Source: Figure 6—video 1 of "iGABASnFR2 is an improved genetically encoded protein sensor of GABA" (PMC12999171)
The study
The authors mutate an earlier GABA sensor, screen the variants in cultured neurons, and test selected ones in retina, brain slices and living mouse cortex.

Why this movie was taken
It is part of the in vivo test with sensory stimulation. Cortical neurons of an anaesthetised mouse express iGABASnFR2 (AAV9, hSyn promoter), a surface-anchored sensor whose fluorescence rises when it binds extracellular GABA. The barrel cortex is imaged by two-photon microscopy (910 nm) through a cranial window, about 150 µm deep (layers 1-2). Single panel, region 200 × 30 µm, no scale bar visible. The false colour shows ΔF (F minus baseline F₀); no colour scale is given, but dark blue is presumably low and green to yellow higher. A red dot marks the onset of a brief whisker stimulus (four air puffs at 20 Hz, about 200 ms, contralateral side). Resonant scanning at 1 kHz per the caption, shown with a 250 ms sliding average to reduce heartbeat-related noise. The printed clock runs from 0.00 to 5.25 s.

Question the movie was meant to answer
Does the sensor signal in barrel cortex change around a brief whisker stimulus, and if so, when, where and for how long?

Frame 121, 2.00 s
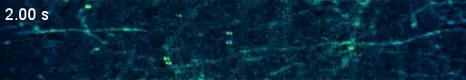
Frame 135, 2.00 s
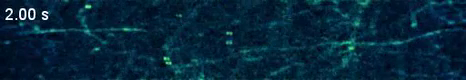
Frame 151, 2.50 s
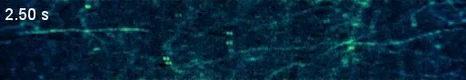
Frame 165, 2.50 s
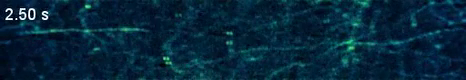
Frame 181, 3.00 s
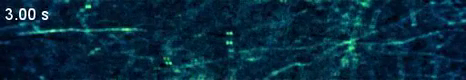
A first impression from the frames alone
Neurites fall into two groups: early starters that resist later dips, and late starters that drop out twice together. Seen: at 1.75 s the neurite running away from the crossing point, the crossing point and some compact spots are already bright, while the long process is almost absent and the oblique segment is not clear. The long process appears strongly at 2.00 s, and the oblique segment strengthens up to 3.00 s. At 3.75 s and 4.75 s the late structures fade most and the early neurite fades least, so those images look like the 1.75 s image. Inference: order of appearance predicts order of loss, as if one hidden variable sets the whole pattern. A slow displacement in depth that sweeps different processes through focus would do this. A biological alternative is two compartments with different GABA exposure or sensor load, one needing more release to become visible. The notes describe the separate exchanges but not this shared ordering.

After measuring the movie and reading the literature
Neurite order probably reflects a shifting focus
In this one trial, neurites that light up first after a whisker puff also fade least later, but because small patches of the image dim while the rest brightens, and were partly visible before the puff, a small movement of the tissue through focus is a likelier (though untested) cause than two groups of neurites sensing GABA differently.

The reader asked whether neurites that light up late after a whisker puff are the ones that later drop out. In this single trial they are. The movie holds 22 images; the onset (1.75 s) and the two losses (3.75 and 4.75 s) are one image each. The long process and the oblique segment have only 0.2-0.3 of their following level at 1.75 s and fall to about half and 0.4 later; the right-hand neurite starts at 0.65 and keeps 1.04 and 0.62. Over 51 structures, onset predicts resistance to each loss (rho 0.61, 0.62), and brightness does not explain it. But there are not two groups: one component fits best. And 4.75 s is a lasting step down rather than a dip.

The cause cannot be settled here. No z-stack, inert fluorophore, unaveraged data or second trial is available. The evidence is also mixed. Among bright structures only 3 of 51, or 1.4% of their area, truly reverse. Most rise and fall together, and brightening far exceeds dimming. A graded GABA exposure could produce that much.

What it does not produce is exchange. Patches chosen because they were brighter at 1.75 s than at the 3.0-3.5 s plateau brighten again at both later events in 56 of 65 cases (23 of 34 without background subtraction), against a field rate of 0.32 (0.18); a control pair gives 37 of 65. Of these patches, 43 of 65 were already brighter at 0.5-0.75 s, before the stimulus. The clearest is the segment just right of the crossing, which vanishes at 3.0 s when the long process is brightest, and returns at both losses. Approximate sideways alignment does not remove the effect. Small movement in depth is the simplest account, and I put it at 0.65 as the main source of the ordering.

This does not make the GABA response false: a widefield study saw whisker-evoked iGABASnFR2 signals that inert cpSFGFP lacked. A rise and a displacement may coexist.

The source paper shows one field-averaged trace from a different scan and describes a general rise; its in vivo Methods describe no registration or z-motion check. Depth-motion artefacts, whisker-evoked changes in inert GFP and vessel-driven deformation are all published. The ordering is seen; the mechanism is inferred. Its use is as a caution: single-neurite timing in this movie should not be read as GABA biology.

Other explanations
(a) One GABA rise read through differing local exposure, sensor load or saturation. For: predicts the same onset-loss ordering from one variable, and most bright structures (46 of 51) do not reverse. Against: it is monotonic, so it does not explain the 56 of 65 patches that fall and return, or their pre-stimulus brightness. Saturation is unlikely: the paper's estimate is a 2-2.5 µM increase at peak against an on-cell EC50 of 6.4 µM. About 0.15 as main cause; it may coexist with displacement.

(b) Vascular or absorption effects. For: whisker-evoked changes in inert GFP, with adjacent subregions up and down, are published. Against: broad absorption should not exchange neurites a micron or so wide. No vessel channel here. About 0.12; vessel dilation could also cause the displacement.

(c) Uniform gain or display scaling. Against: at 3.75 s the oblique segment is at 0.48 while the right neurite is at 1.04. About 0.03.

(d) Noise, regression to the mean, shared denominators. Against: onset and losses use separate reference images; control images give -0.45 to +0.35; shifted-mask nulls follow the field mean. But each event is one image. About 0.05.

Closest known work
Nearest: PMC7318612 (opened): z-shifts of a few microns make small structures gain or lose intensity and distort apparent activity during two-photon imaging. Same mechanism as proposed; differs in awake locomotion, SyGCaMP6f, visual cortex, and it measured z, which is not possible here.
PMC10853926 (opened): whisker stimulation changes a 5-HT sensor and inert GFP alike, with adjacent subregions up and down. Same stimulus, same cortical area; differs in sensor, a mainly decreasing mean, and a haemodynamic attribution.
PMC12119086 (opened): two-photon GFP controls; describes vessel-driven tissue deformation and excludes data with visible z-motion.
PMC12358812 (opened): widefield iGABASnFR2; whisker-evoked onset 75-150 ms, no significant change with inert cpSFGFP. Supports a real response, does not resolve neurites.
PMC13735383 (opened): slow, load-dependent, spatially heterogeneous GABA clearance in slices; best support for rival (a), no onset-loss ordering in the passages read.
PMC10615848 (search result only).
Left as new: only that this movie shows the ordering with patches that reverse; the mechanism is known.

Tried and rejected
Two discrete groups: rejected by BIC and bimodality coefficient. A sliding in-focus window along the long process: x=140-165 reads 18 at 1.75 s and about 4-8 at plateau while x=18-140 brightens, but beyond x=165 values are near noise, so not relied on. The compact spot near (161,64), falling from about 50 to 15, was not used: it lies beside a very bright spot and may be a compression or scan artefact. In-plane motion as the whole cause: rejected, reversal survives approximate alignment. Widespread reversal among bright structures: looked for and not found (3 of 51). Latency was not used, because the averaging window is uncertain. First lateral registration failed, redone.

